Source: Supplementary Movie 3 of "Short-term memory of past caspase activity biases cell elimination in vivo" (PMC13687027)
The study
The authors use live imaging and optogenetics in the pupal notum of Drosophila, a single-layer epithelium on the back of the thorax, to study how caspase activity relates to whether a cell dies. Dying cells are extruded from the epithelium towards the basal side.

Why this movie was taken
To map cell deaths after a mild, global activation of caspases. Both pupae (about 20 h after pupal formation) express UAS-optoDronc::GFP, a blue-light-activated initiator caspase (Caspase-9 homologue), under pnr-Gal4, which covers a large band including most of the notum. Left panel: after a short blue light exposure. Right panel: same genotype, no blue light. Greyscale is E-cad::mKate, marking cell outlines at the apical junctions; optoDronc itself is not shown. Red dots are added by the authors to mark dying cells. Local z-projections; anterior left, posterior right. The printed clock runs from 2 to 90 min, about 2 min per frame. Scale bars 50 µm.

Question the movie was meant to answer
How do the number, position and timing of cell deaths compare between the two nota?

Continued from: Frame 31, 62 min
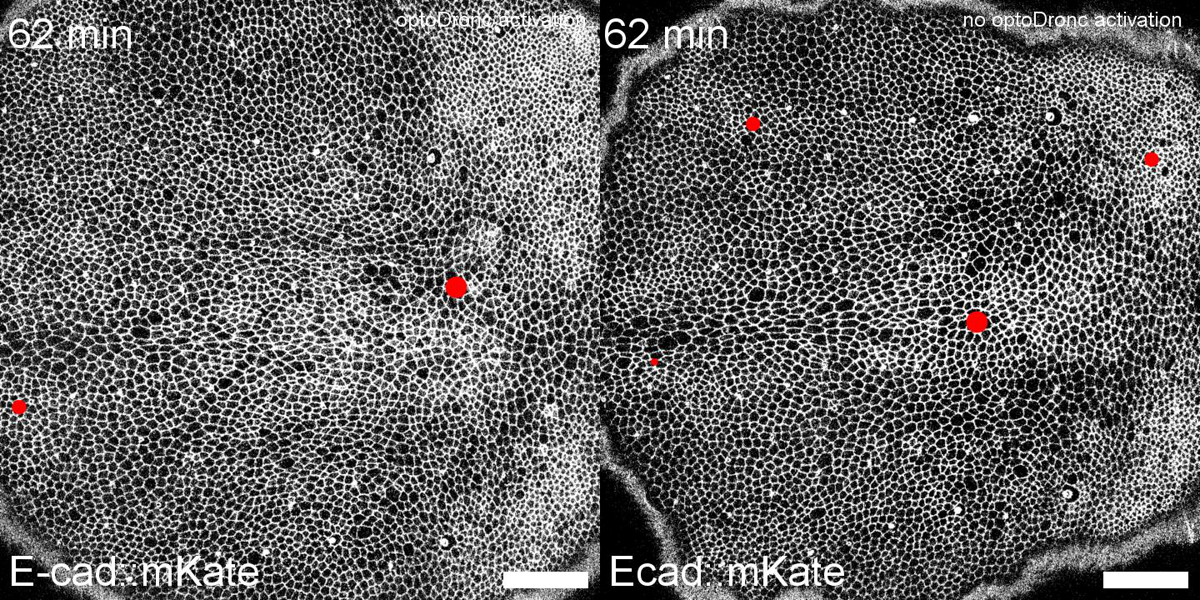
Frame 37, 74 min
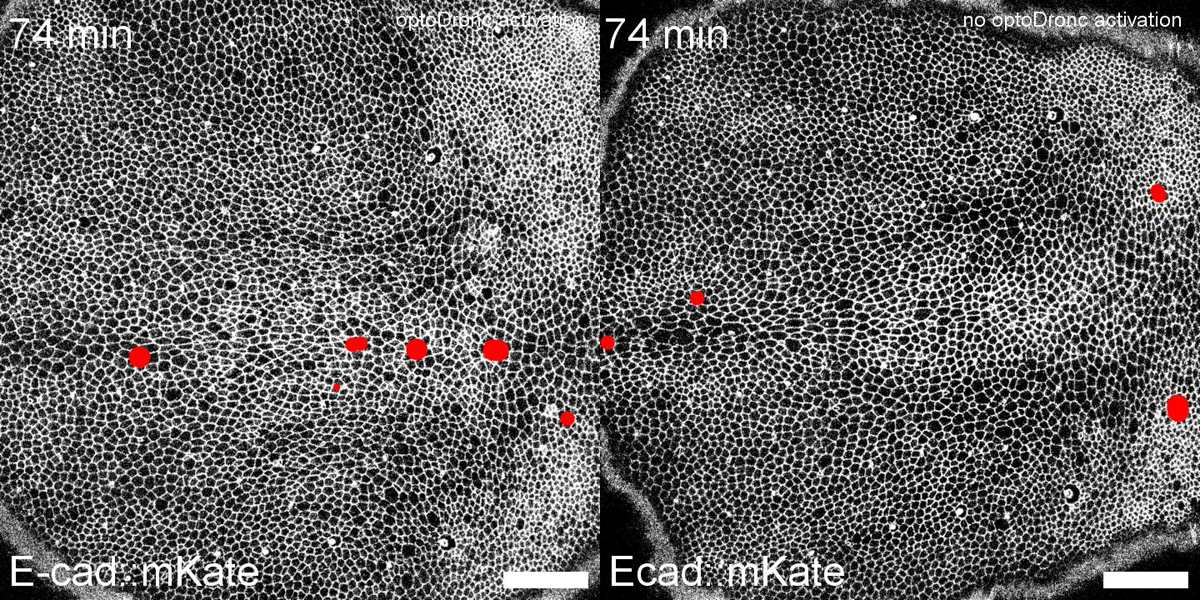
Cells along the exposed midline re-enter execution, so the lull was temporary. I count about nine new deaths in the exposed sheet, most of them on or beside the midline, against about seven in the unexposed sheet. Most exposed losses cluster at 68–72 min in a row from anterior to posterior midline, including what look like two adjacent pairs. My suggestion that the light's effect was fading is therefore unproven. Because deaths rose in both sheets, this bout could be delayed optoDronc output or mostly the midline's own spontaneous death programme. At the posterior pair, small cells had been narrowing since about 50 min and were collapsed before marking, so this is a slow elimination rather than a sudden one.

The row's groups are several cells apart or more, which would fit local ERK protection between them. The paired deaths fit neighbours that committed before such protection acted.

In the unexposed notum, the previously death-prone posterior midline loses no cells. Instead, cells die near the anterior midline and far posterolaterally on both sides, the latter perhaps outside the pnr domain. The posterior distortion at 66 min recovers by 70 min, indicating movement, and both E-cadherin networks remain closed.

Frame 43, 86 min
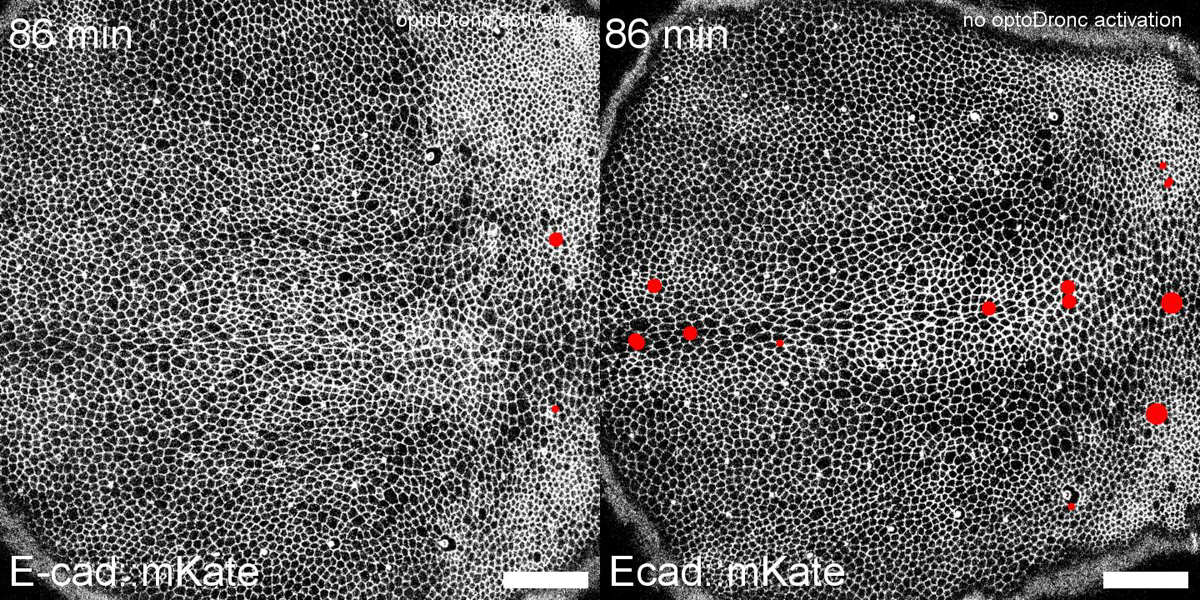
Cells in the unexposed notum now die much faster, while death nearly stops in the light-exposed one: from 74 to 86 min I count about 15 new deaths against two. This is the first clear reversal, and it argues against sustained optoDronc output. Light may have advanced deaths of cells already near threshold, leaving fewer to die now, or ERK protection around the many losses may restrain survivors. With bouts in both sheets and one pupa each, chance timing remains possible.

The unexposed posterior midline resumes losing cells, so its earlier pause was temporary. Cells there die at 76 and 80 min, and a close neighbour of each is marked at 84 min, too soon for any protection to have stopped it. Others die along the anterior and central midline and posterolaterally, one beside a bristle organ.

The exposed sheet's two deaths lie posterior, on opposite sides of the midline. Where its recent midline row's markers have faded, E-cadherin outlines are continuous, supporting closure.

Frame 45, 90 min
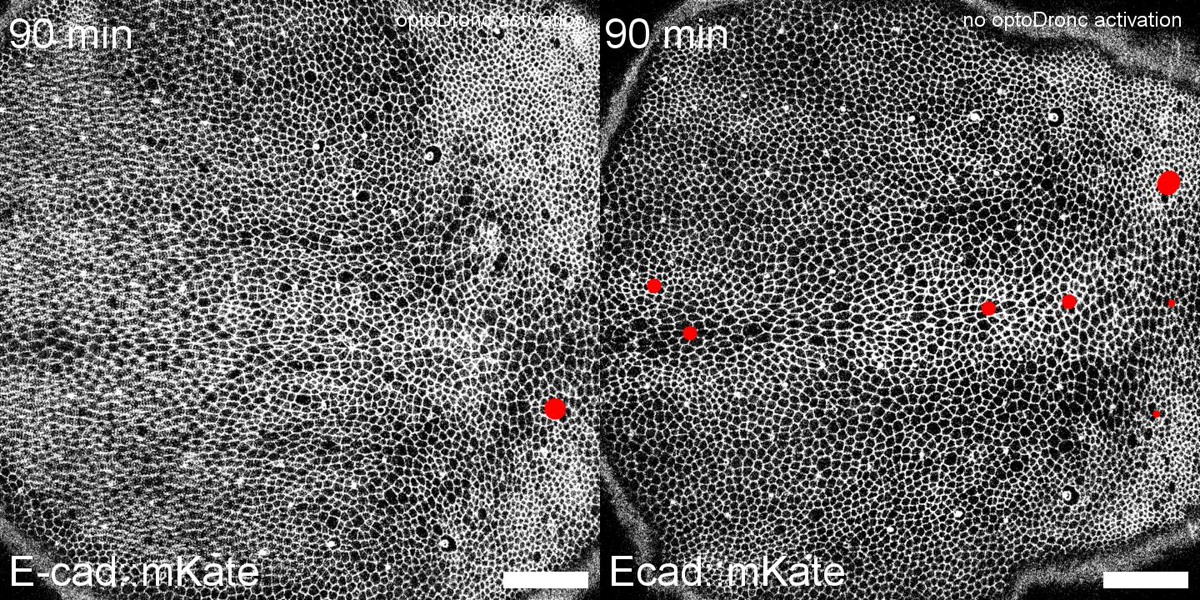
Neither notum gains a marked death between 86 and 90 min; existing markers only grow, shrink or disappear. This need not mean that cells stopped dying: each mark begins two frames before its largest size, so deaths placed after 90 min could not be annotated. The exposed notum was already nearly quiet, so its low rate is at least consistent with a spent response.

Summing my counts of individual marks, the exposed notum loses about 90 cells and the unexposed about 50. The excess is early: about 75 against 20 by 42 min, then roughly 18 against 30. Mild optoDronc activation therefore probably advanced execution in cells near threshold; waning activity, depletion or ERK protection could each limit later deaths. Both sheets repeatedly lose midline cells, but exposed losses also extend anterolaterally, suggesting light amplifies local sensitivity. One pupa each cannot establish this.

Unexposed anterior midline cells have continuous E-cadherin outlines where markers faded, supporting closure. The exposed anterior outlines blur only at 90 min, probably through movement, so sealing cannot be judged there.

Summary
The notum stays sealed while single cells and small files of neighbours are lost: in this tissue, known from other work, caspase-active cells constrict apically over about 30 min (PMC9233712) and leave basally as neighbours close the gap. Blue light should cluster optoDronc and push many cells toward that fate, but only a small minority died. The exposed sheet had its first marked deaths by 8 min, mostly along the midline, while the unexposed sheet had none until 16 min. Marks come late in extrusion: in both sheets some of the first marked cells were already constricting when recording began, so their commitment may predate the movie. Exposed deaths then spread anterolaterally and posteriorly, with bouts at 16–18 and 28–30 min. The unexposed notum lost cells repeatedly near the posterior midline from about 26 min. Exposed deaths slowed from 42 to 62 min, returned along the midline at 68–72 min, then nearly stopped, while unexposed deaths rose from 74 to 86 min. Where markers faded over well-focused tissue, E-cadherin outlines were continuous, which supports closure. Neither caspase activity nor ERK was imaged, so thresholds and protection remain inferences.

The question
The movie answers partly. Counting individual marks, about 90 cells died in the exposed notum and 50 in the unexposed. The excess is early: seven against none at 12 min and about 75 against 20 by 42 min, then roughly 18 against 30. Both sheets lose midline cells, but exposed deaths also form anterolateral and posterior groups. Light therefore probably advances and broadens death within an existing regional bias. The paper's Supplementary Movie 6 supports a light effect: hid depletion almost abolishes normal extrusion (PMC9233712), yet a light-exposed hid-depleted notum loses many cells from about 10 min, most within 45 min, largely along the midline. One pupa per condition, differing fields of view, touching markers, and deaths unfinished at the end limit this conclusion.

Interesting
First, neighbouring cells often die together, even without light: a file of four at the exposed posterior midline (28 min) and an unexposed trio (26 min). They may share a low threshold, or commit before ERK protection acts. In the exposed sheet, marks within about 1.5 cell diameters and 4 min of each other are more than twice as frequent as when death times are shuffled (36 pairs against about 15), but the excess rests mainly on touching marks. Test it in more pupae with ERK and caspase reporters.

Second, exposed deaths fall below the unexposed rate after 74 min. Activity may wane, sensitive cells may be depleted, or survivors protected. Supplementary Movie 5 argues against lasting depletion or protection: a region pulsed an hour earlier loses at least 16 cells after local activation, against about four in a region pulsed once, so surviving an earlier pulse seems to sensitise cells. Waning activity is then more likely, but confidence is low, because bouts occur in both sheets. Repeat in several pupae, and give this whole notum a second pulse after 90 min: waning predicts a renewed burst.

Third, exposed deaths far from the midline are strongly one-sided: about 35 marks on one side against three on the other. This could reflect patchy survival signalling, uneven optoDronc or light, or unequal framing. Confidence in a biological cause is low. Measure optoDronc::GFP afterward and compare both sides across pupae.

